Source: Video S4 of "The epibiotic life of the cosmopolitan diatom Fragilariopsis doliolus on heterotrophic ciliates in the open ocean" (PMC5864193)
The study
The authors use imaging, DNA sequencing and Tara Oceans data to characterise an association between a pennate diatom, F. doliolus, which forms barrel-shaped chains, and tintinnids, heterotrophic ciliates living in a test called a lorica and bearing membranelles at its opening.

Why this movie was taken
It is one of four live recordings of the consortium, complementing observations of fixed samples. Plankton was collected off Ubatuba, Brazil, with a 20 µm mesh net in June–July 2017, kept at 21–23 °C and observed within about 1 h. It is a single transmitted-light view without stains or any stated treatment, taken on an inverted microscope with a 40X objective and high-speed camera. The sample is mixed natural plankton; the text says a centric diatom is among the co-occurring species in this movie, but not which object it is. The tintinnid species is not stated. Recordings were made at 500 or 1000 frames per second and stored at 30; the rate for this file is not given and no clock is printed. Scale bar 50 µm.

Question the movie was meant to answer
How does the live consortium behave among other plankton?

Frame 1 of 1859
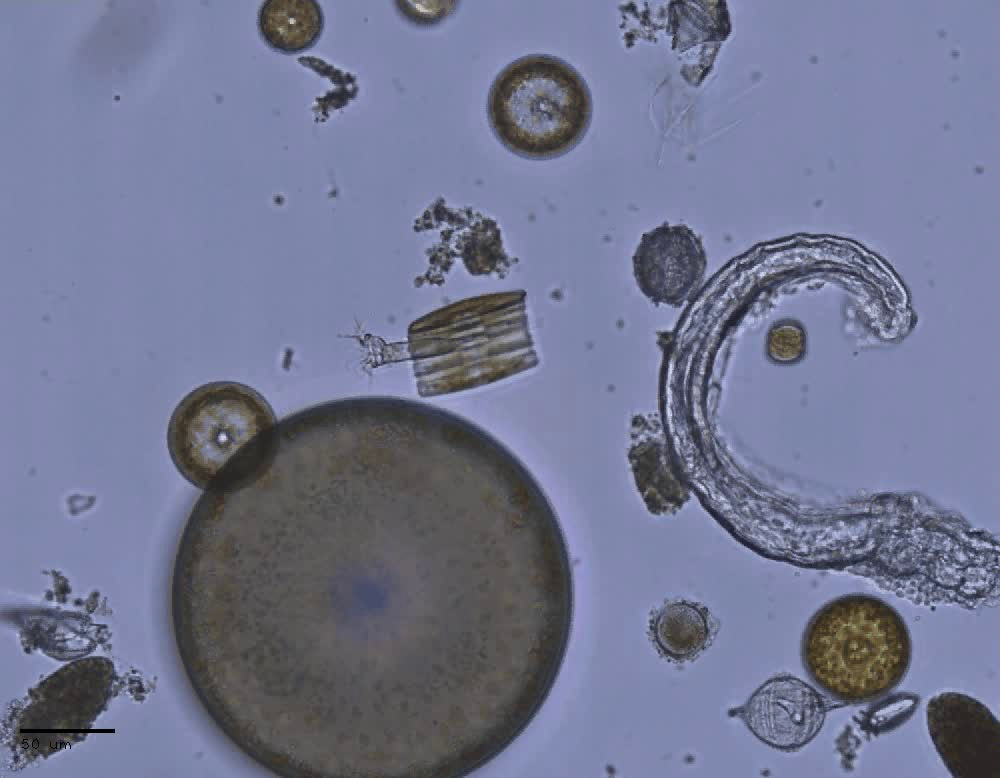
The consortium at the centre joins two organisms: *F. doliolus* cells, linked side by side into a barrel about 60 µm long, and a tintinnid ciliate whose front end emerges from one opening. Each diatom has a rigid silica frustule, and the brownish material along the barrel walls is probably its plastids, so the chain looks pigmented and intact. The tintinnid normally lives in a lorica, here presumably enclosed by the barrel; the narrow, straight-sided neck could be lorica or extended cell body. In tintinnids generally, beating membranelles around the mouth both propel the cell and draw in food, and disturbance makes the cell retract. Diatoms like these have no swimming organelles, so any swimming by the pair should come from the ciliate.

The ciliate is now extended, with its flared oral end and splayed membranelles outside the barrel, a posture fit for swimming or feeding, though one frame cannot show beating. Around it lie aggregates and other plankton, including pigmented discs that look like centric diatoms; the largest, about 210 µm across, dwarfs the consortium. The movie asks how the ciliate moves its diatom load among these neighbours, and whether contact changes its behaviour. Possible benefits, such as motility for the diatom or protection for the ciliate, remain hypotheses here.

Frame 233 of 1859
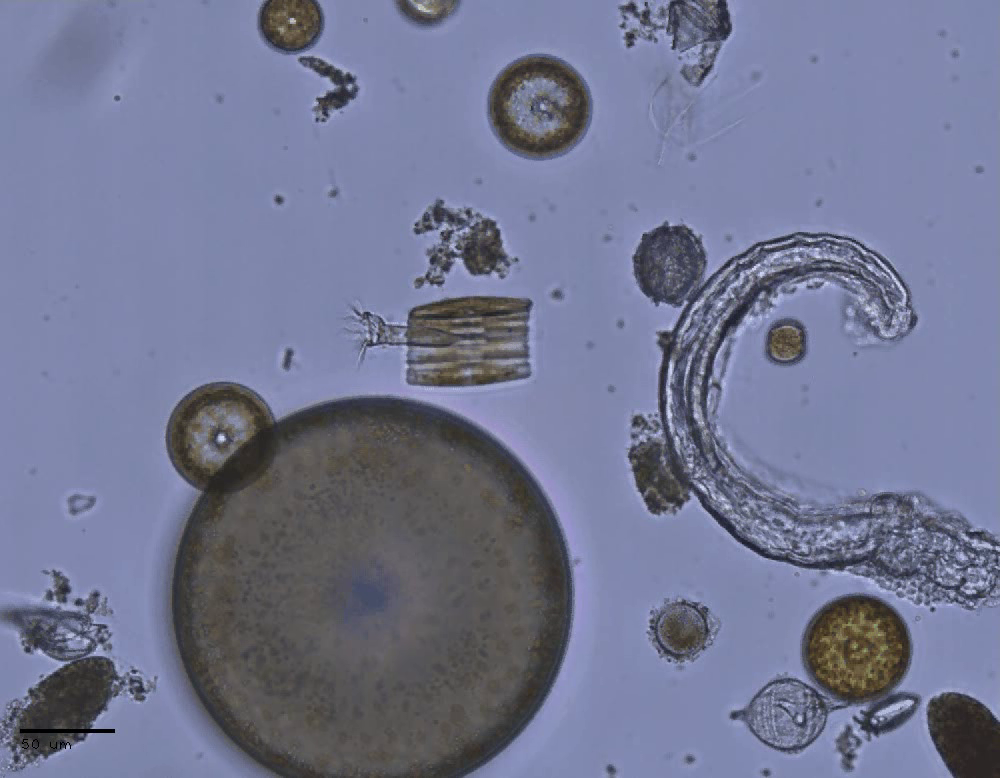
The ciliate tows its whole diatom load forward, then throws itself into reverse. It first pulls the barrel about 14 µm oral end first; by about frame 117 the barrel's front corner has come within roughly 1 µm of the giant disc's rim in this view, and the pair then backs up about 13 µm, nearly to its start. The barrel pivots by about 12°, most of it while backing, which swings that corner off the rim.

A true reversal of the beat is probable. A small centric diatom and a particle ahead of the mouth shift less than 1 µm toward the ciliate during the tow, then 1–1.6 µm away from it during the backing, while distant neighbours hardly move. That fits membranelles that draw water in and then drive it out, and argues against an elastic tether or bulk flow simply dragging the pair back. The membranelles repeat their arrangement roughly every 17–20 frames, so they keep beating throughout.

In *Paramecium*, touching an obstacle lets Ca²⁺ in and reorients the cilia, so the cell backs off (PMC8208649). The disc may be such a trigger here, though contact is not proven and a spontaneous reversal would look the same. The ciliate stays extended, so this is not withdrawal into the lorica. The diatoms turn as one rigid unit, and the neck's outline tapers inside the barrel, favouring a narrow lorica within it.

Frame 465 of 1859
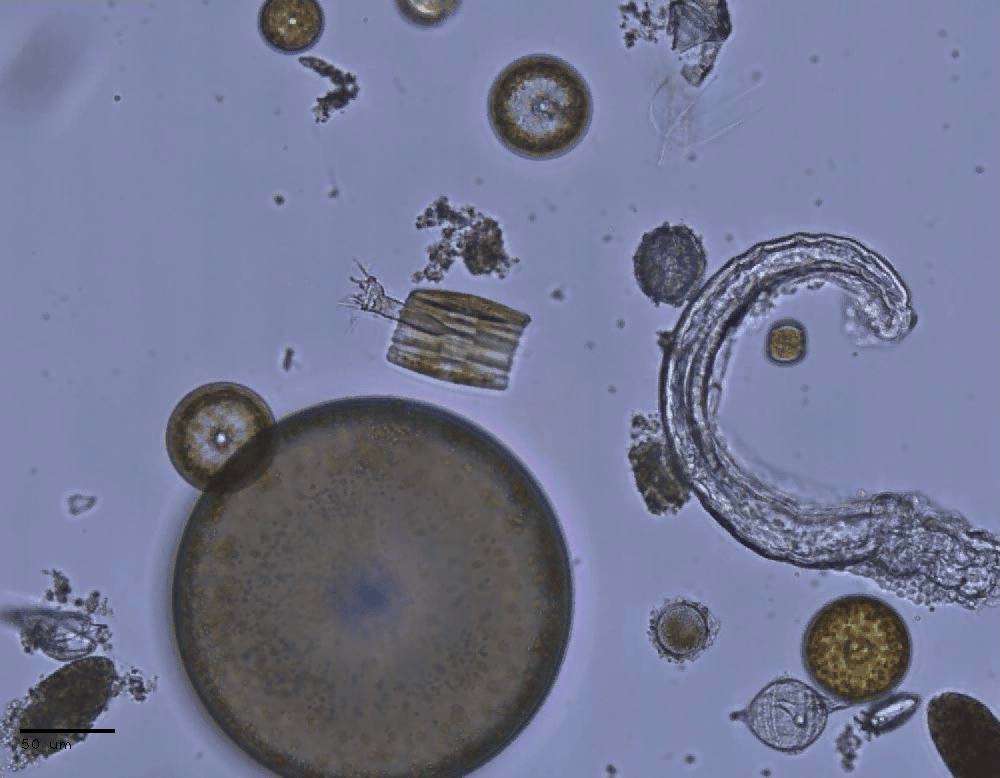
The ciliate is now mainly steering rather than travelling. It swings its oral end about 17 µm toward the side where the debris aggregate lies and turns the barrel by roughly 18°. Most of the turn is done by frame 349; the new heading then holds while the pair creeps forward, for about 5–6 µm in total. Backing, then turning, then moving forward is the order of an avoiding reaction in *Paramecium* (PMC8208649), so this ciliate is probably redirecting itself away from the disc after its reversal. Distant neighbours stay put, but the aggregate's nearest tip yields by about 2.5 µm as the barrel swings toward it, so the pair is disturbing its surroundings at close range.

The neck sits off the barrel's midline, on the aggregate's side, so straight forward pull there should turn the pair the other way. The ciliate is therefore probably beating its membranelles asymmetrically or directing thrust sideways, though uneven drag could also contribute. The membranelles repeat their arrangement about every 20 frames, so slow progress does not mean that they have stopped. No prey capture is visible.

If all frames recorded at 500–1000 per second were kept, the interval lasts under half a second and progress is only about 10–25 µm/s. Free-swimming tintinnids generally go much faster, so stroke direction, load, nearby surfaces or an unseen tether may be restraining this pair.

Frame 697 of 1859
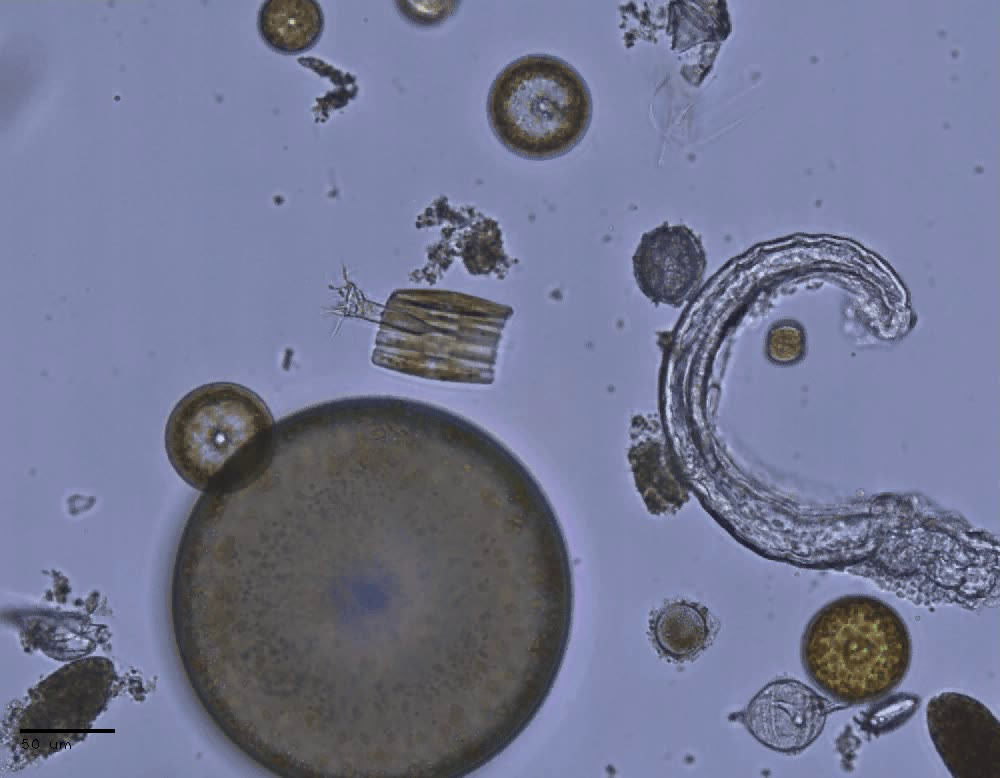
The ciliate has gone from steering back to forward towing, hauling its diatom barrel about 9 µm oral end first. Progress is slow until about frame 581, then roughly doubles in pace, with no backing up. As the pair speeds up, it also loses about 5° of its earlier tilt, the front swinging away from the aggregate while the trailing end comes round. That is the turn expected when thrust pulls straight ahead through a neck set off the barrel's midline, so the ciliate has probably relaxed its sideways steering and returned to a more symmetrical beat, though uneven drag remains possible.

The membranelles stay splayed in changing arrangements, and no prey capture or retraction is visible. Most neighbours stay put, so the ciliate still supplies the force. Adding the earlier creep, the pair is now about as far forward as on its first excursion, so the movement does not yet rule out an unseen tether.

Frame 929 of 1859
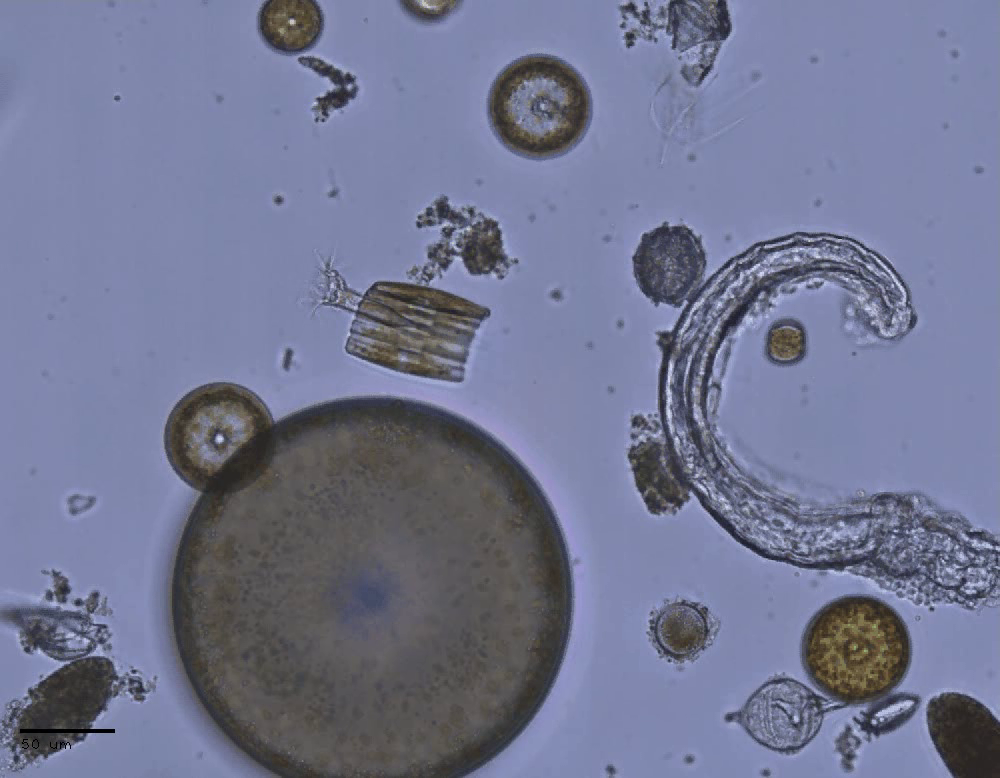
The ciliate keeps towing its diatom barrel oral end first, covering about 13 µm without a visible pause or reversal. The pace matches the faster one it reached after frame 581, easing slightly toward the end, so its membranelles are sustaining a forward beat; they stay splayed and still repeat about every 18 frames. The heading holds until about frame 813. The pair then tilts by roughly 5°, the oral end swinging back toward the aggregate while the tow continues.

This turn weakens my earlier account of the opposite swing: off-centre straight pull alone does not fix the heading at this pace. The barrel's wall has now reached the aggregate's lowest tip and appears to touch it, and that tip sits more than 3 µm from where it began, displaced away from the diatoms. Drag or a light pivot there could therefore help turn the pair, as could an adjusted balance of the membranelle beat.

The pair is now well past its first forward limit, making a short, fixed tether unlikely. Most other plankton stays put, so this is still ciliate-driven transport. The frustule chain and its grip on the tintinnid remain intact, with no retraction or prey capture visible.

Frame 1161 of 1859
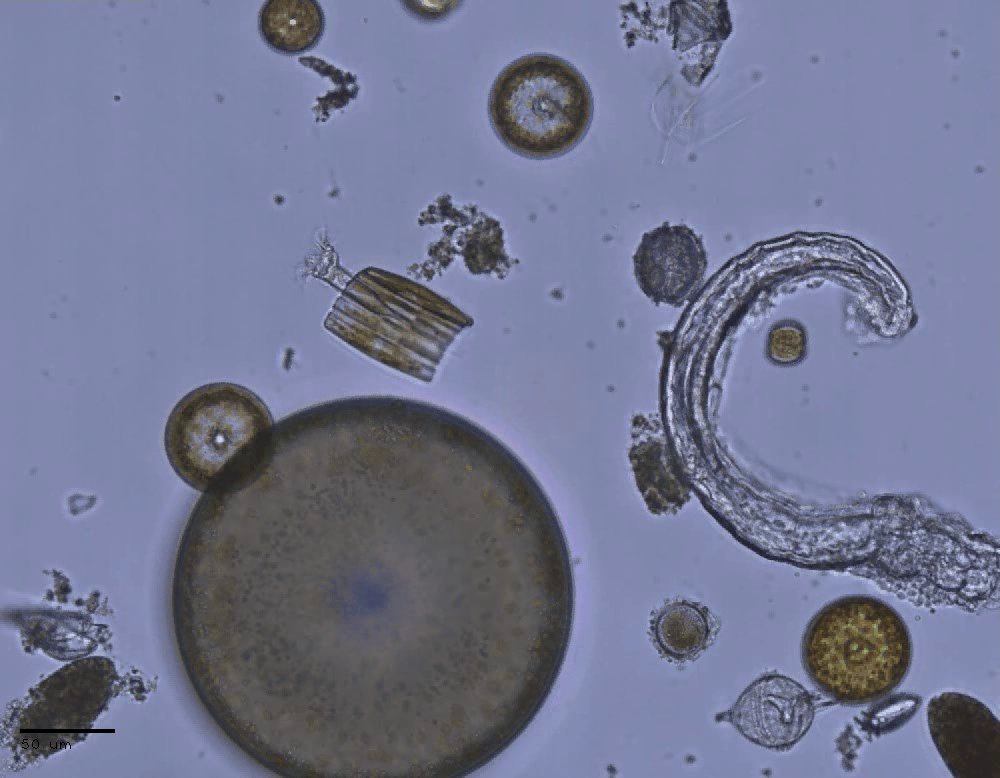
The ciliate is now turning more than it travels, so the consortium follows a tight, curved path past the aggregate. It carries its diatoms only about 10 µm oral end first, slower than before, while the barrel rotates by roughly 13° toward the aggregate's side. Most of that turn comes after frame 1006. Around frames 1117–1153 the barrel's advance almost stalls while its rotation continues, without any backing.

The aggregate takes part in this. Its tip lies against the barrel's wall in this view and is displaced further, to about 5 µm from its starting place, away from the diatoms. The barrel is therefore pushing it aside, by contact or through the thin layer of water between them, and may lose speed to it. The membranelles keep their rhythm of about 18 frames per cycle, so the slowing is not a slower beat. The turn could come from an uneven beat, from the drag of the aggregate on that side, or from the nearby giant disc.

The ciliate neither withdraws nor reverses, so such close passage need not trigger an escape response. Contact with a solid does not always do so in *Paramecium* either, where only about one contact in ten evokes backing (PMC10206458).

Elsewhere a horned, armoured cell, probably a *Protoperidinium*-like dinoflagellate, has begun to creep horn first, by about 4–5 µm.

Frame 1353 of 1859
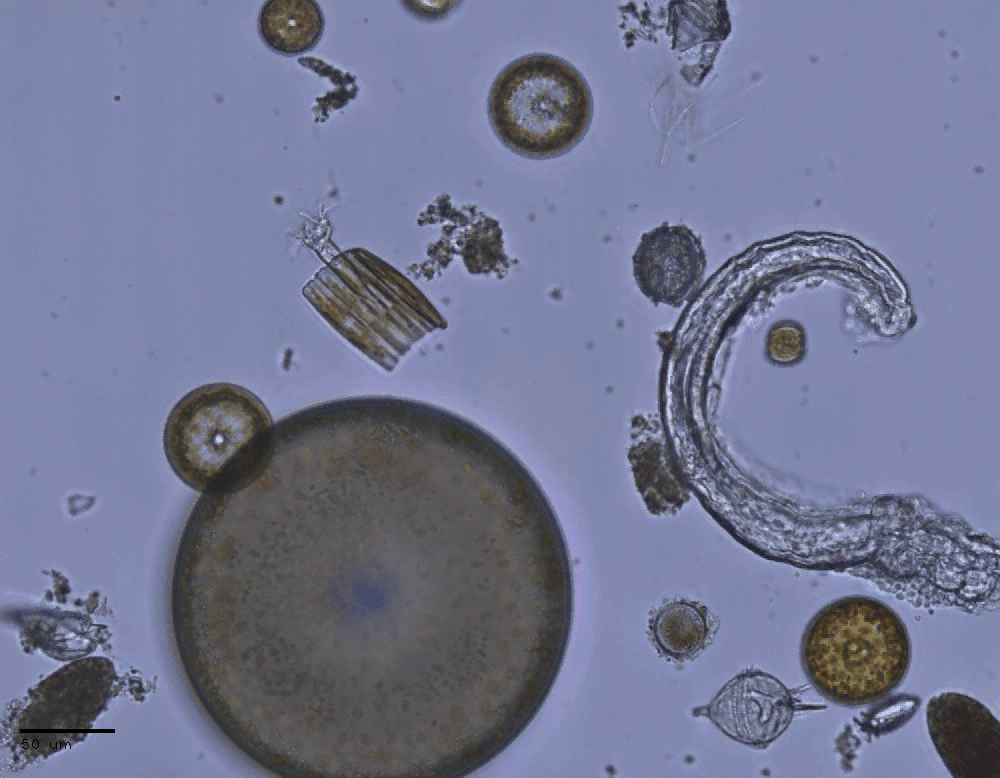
The ciliate speeds up while holding its turn, carrying the diatom barrel about 14–15 µm oral end first in a shorter interval, roughly 1.7 times its previous pace. The barrel rotates another 14° or so in the same direction, and its path keeps following its axis. Rotation and advance are both gradual, with no pause. The membranelles still cycle about every 18 frames, as before, so the extra speed comes from farther travel per beat rather than faster beating: a more effective stroke, or less resistance.

Less resistance is plausible, because the barrel is drawing clear of the aggregate. A visible gap opens between them, yet the aggregate's tip remains displaced by 5–6 µm, so water or unseen mucus may still couple the two. The gap from the giant disc hardly changes, so drag on that side cannot be excluded, and an uneven beat could still be driving the turn.

The dinoflagellate has picked up speed too, advancing about 11–12 µm horn first past stationary neighbours. Dinoflagellates swim with flagella, though no beating is resolved here. It is far from the consortium, and nothing suggests that the two interact.

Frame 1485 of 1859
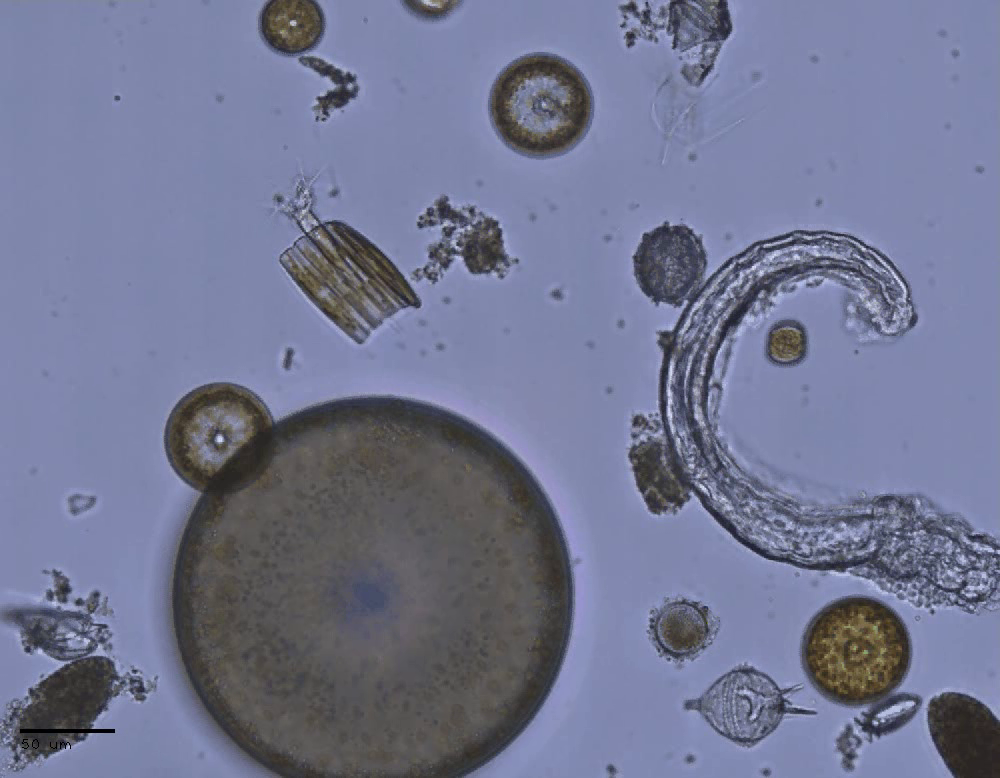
The ciliate accelerates and comes out of its turn. It carries its diatom barrel about 19 µm oral end first, and its pace climbs within the interval from about 0.08 to 0.21 µm per frame. The barrel rotates about 5° further in the same direction, but that turn fades and has ended by about frame 1465, leaving an almost straight path.

The membranelles keep cycling about every 18 frames, so the beat has not quickened; each cycle now moves the pair nearly 4 µm instead of about 1.5 µm. Either the stroke has become more effective or resistance has dropped. Both obstacles are being left behind: the gap to the giant disc has about doubled, and the aggregate's tip, displaced while the barrel passed, has sprung back by nearly 3 µm. Release from their drag could explain the speed-up and the end of the turn together, though a straighter stroke is not excluded. The oral end is also starting to lose focus while the barrel stays sharp, so the pair is probably tipping out of the viewing plane. The chain stays intact and attached, with no retraction or prey capture visible.

The armoured dinoflagellate advances only about 6 µm. Its surface pattern and rear spines change aspect, suggesting that it rolls as it swims; in dinoflagellates generally, the transverse flagellum contributes to such rotation.

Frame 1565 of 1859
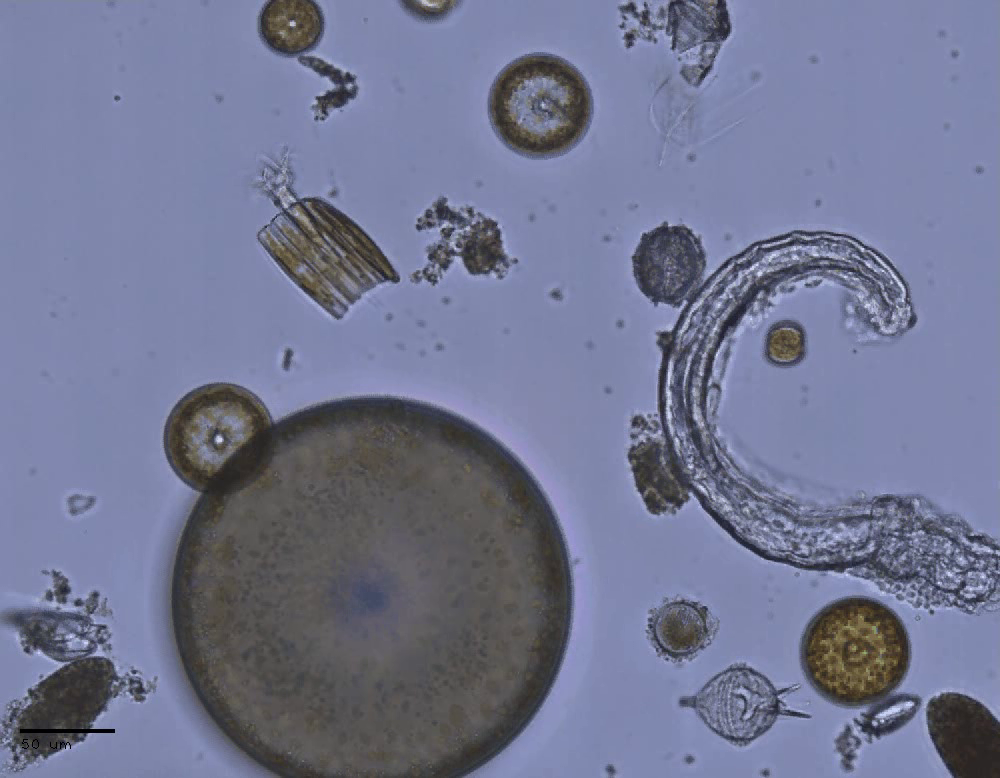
The ciliate has reached its top speed so far and has stopped turning, so its thrust now goes almost entirely into carrying the diatoms forward. The consortium covers about 17 µm oral end first at an even pace, the speed it had built up to by the end of its acceleration. Its path follows the barrel axis. The earlier rotation has ended, with only about 1° of swing back the other way, so thrust and drag are now nearly balanced from side to side.

The barrel's gap from the giant disc widens from roughly 28 to 42 µm with no further gain in speed, so the disc's drag matters little by now. If every frame was kept, speed is roughly 100–200 µm/s, nearly ten times the early creep. The membranelles cycle about every 18 frames now and did so about every 20 during that creep, so neither the diatom load nor a slow beat explains the slow start. A differently aimed stroke, or hindrance from the disc, the aggregate or the glass, remains possible.

The chain stays rigid and attached, and the ciliate shows no retraction. The aggregate's tip continues to relax back. The dinoflagellate advances about 3 µm, while its spines and surface pattern again change aspect, consistent with continued rolling.

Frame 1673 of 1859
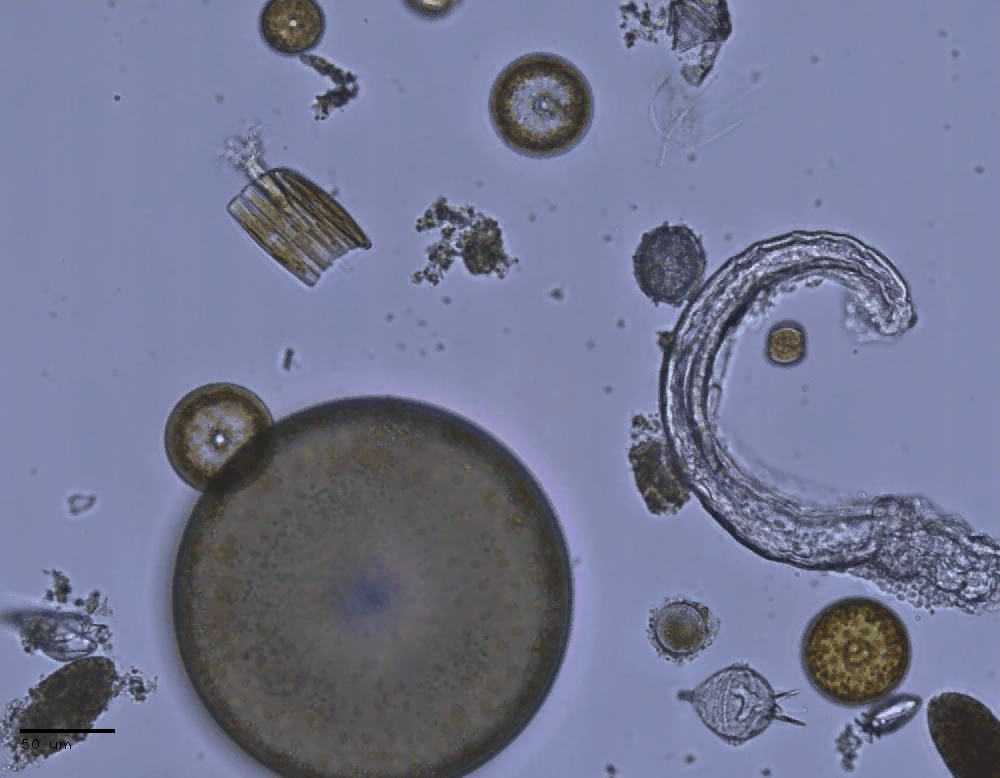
The ciliate continues to cruise, carrying its diatoms about 23 µm oral end first at an even pace, the same distance per frame as before. The path stays close to the barrel axis. Any rotation is only about 2°, continuing the slight swing away from the aggregate's side, so the membranelles, still cycling about every 18 frames, are probably delivering steady, nearly balanced thrust.

The gap from the giant disc widens further, from about 42 to 62 µm, without a gain in speed. Relief from its drag could have helped the earlier speed-up, but is now probably exhausted, leaving stroke effectiveness and the barrel's own drag to set the pace. The same frustules keep facing us, so the pair shows no clear roll about its long axis. The oral end has blurred while the barrel stays sharp, however, so the pair is probably swimming slightly up or down through the water, and true speed may be a little higher than it appears. The chain stays attached.

The dinoflagellate, by contrast, advances only about 2–3 µm but tilts by roughly 7° as its surface pattern changes aspect, so it is mainly reorienting.

